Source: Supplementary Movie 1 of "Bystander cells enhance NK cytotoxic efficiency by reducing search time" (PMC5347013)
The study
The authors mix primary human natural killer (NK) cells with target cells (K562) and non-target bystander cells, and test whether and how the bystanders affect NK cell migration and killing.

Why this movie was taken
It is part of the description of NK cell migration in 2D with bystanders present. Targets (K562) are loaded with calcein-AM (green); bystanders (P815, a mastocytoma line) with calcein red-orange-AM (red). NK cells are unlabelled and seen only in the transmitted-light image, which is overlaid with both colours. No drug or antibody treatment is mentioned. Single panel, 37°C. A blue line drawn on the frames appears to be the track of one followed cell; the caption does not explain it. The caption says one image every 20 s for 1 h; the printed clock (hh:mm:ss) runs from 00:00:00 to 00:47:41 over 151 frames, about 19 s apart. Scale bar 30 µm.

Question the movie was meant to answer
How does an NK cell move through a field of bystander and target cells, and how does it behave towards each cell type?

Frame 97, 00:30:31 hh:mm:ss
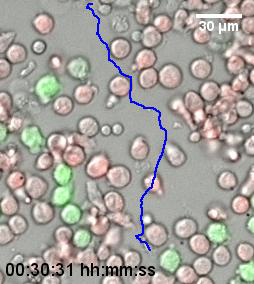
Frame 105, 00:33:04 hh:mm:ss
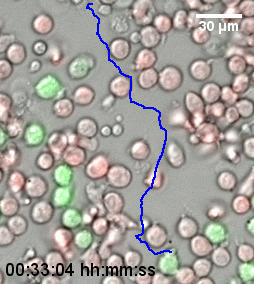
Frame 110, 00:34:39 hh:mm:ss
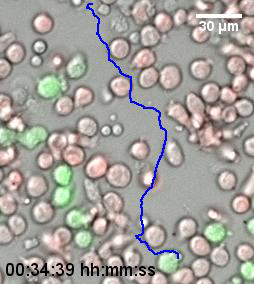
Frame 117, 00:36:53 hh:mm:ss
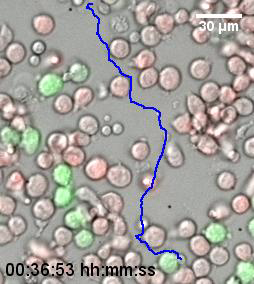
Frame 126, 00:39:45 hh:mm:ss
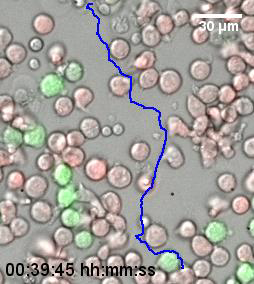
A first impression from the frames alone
A probable NK cell bridges two K562 and the targets are then drawn together. Seen: the dim K562 is about 38 µm from the bright one (centre to centre, by eye against the scale bar) at 8:35. By 36:34 it is about 20 µm away, with a thin dye-free cell stretched between them, and by 41:58 it is about 15 µm away and nearly touching. The bright K562 moves little, so the dim one does most of the travelling. Inference: a cell attached to both targets may contract and reel one in, which would let an NK cell build its own target cluster instead of only searching for one. The dim K562 already made an abrupt shift of about 8 µm near 29 min, before the bridge was visible, so self-movement or a cell crawling beneath it remains possible.

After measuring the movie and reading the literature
A small probable NK cell tows its target
One leukaemia cell travels about 20 µm towards another, most likely carried by a small unstained, probable natural killer cell stuck to it, and the short 'bridge' between the two leukaemia cells appears only after most of that journey is over.

What cannot be tested comes first: NK cells carry no label, there is one real movie and one event, and no force was perturbed. The other two movies are simulations.

The approach is real. The two K562 centres are 38.6 µm apart at frame 28, about 39 at frame 80, 20 at frame 100 and 15.6 at frame 135; the dim cell does most of the travelling. Field drift is below a pixel.

The proposed cause, a bridge that reels the target in, fails on timing. A dye-free link between the K562 is first seen at frames 113-115. By then the gap had fallen by about 17 of 24 µm, fastest at frames 88-101, and had reopened by 5 µm in between. With the link it closes another 7 µm, more slowly, and 30 of 92 link-free windows do as much. Contraction may help at this last stage; it is not shown.

What was missed is a dye-free body on the dim K562 from the first frame. It sits on the forward side at the large leftward move and again after the pair reverses. Over 56 intervals the cell moves towards that side in 73%, but the test is borderline: p=0.036, 0.054 and 0.089 with start, mid and end angles. It is not significant early on and vanishes after frame 114. Correcting for centroid bias keeps it positive. The angles were hand-read, unblinded.

Other cells limit the claim. Six other tracked K562 stayed within 4.7 µm of their start, against 18.8 µm here. Yet only 1 of 3 K562 with a dye-free cell in contact travelled; the bright one and the one reached by the blue-tracked NK cell stayed. The left K562 changes shape by itself, and an untracked K562 in the column shifts early without a clear rider, so self-movement stays a serious rival.

The best account of this single pair is towing by an attached, crawling, probable NK cell, about 65%. Attachment, reversal and order of events are seen; identity and force are inferred.

None of the five figures, the supplement text or the passages read reports it. But human NK cells dragging attached targets is in print, as data not shown (PMC3945532), and so is contact with several targets at once (PMC1828617). What is left is one measured example. That NK cells gather targets into clusters is only an idea.

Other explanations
(1) A bridging NK cell contracts and reels the target in. FOR: frames 114-135 close 6.5-7 µm, nearly all by the dim cell, and the link shortens. AGAINST: most closure precedes the link; slower with it; 30 of 92 link-free windows match it; the first rider has moved to the left side by then, and a P815 joins from about frame 125. As cause of the whole approach about 3%; as contributor to the last 5-7 µm about 30%. (2) K562 self-movement, the body being a bleb. FOR: the dim cell is misshapen early; the K562 at left, with no clear dye-free rider, also changes shape strongly and pushes out calcein-filled lobes (10-frame rms 2.16 µm, max 4.7 µm); one K562 of the lower-left column, not in my six, shifts and changes focus in frames 2-32 and is gone from its place in focus at 151 with no clear rider early on. AGAINST: the body is dye-poor, refractile, nearly pinched off at frames 98-102 and travels round the cell. About 22%. (3) Flow or pushing by neighbours. AGAINST: no common drift, reversal. About 8%. Not decided: the rest.

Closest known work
Nearest, PMC3945532 (opened): human NK cells with 293T cells in microwells; during attachment, mainly for activated NK cells, NK cells were occasionally observed to drag target cells along (data not shown), and some moved at considerable speed while conjugated. Same: towing of an attached target by a human NK cell. Differs: other target line, no bystanders, no account of a target brought to another. PMC1828617 (opened): a single NK cell could contact two or more targets at once; no pulling in the passages read. PMC3480409 (opened): cites nanotubes aiding retrieval of motile targets; more nanotubes go with shorter NK-target distance; here no nanotube is resolved. PMC3464457 (opened): nothing relevant in the words searched. Left as new: only a single measured example with a track, ending beside a second target.

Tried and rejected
Approach starts with the link: rejected; it starts about frames 80-88, link at 113-115. Faster closure with the link: no. Drift, repeated frames: negligible. Centroid bias as the source of the direction result: not by itself, positive after correction of 0.5-3 px. Direction test in subsets: 1-67 p=0.23/0.36, 76-114 p=0.053/0.158, 114-138 p=1.0. Attachment always gives transport: rejected, 1 of 3. All K562 without riders are still: too strong, see the column and left cells. Searches for lymphocytes gathering targets: nothing direct.

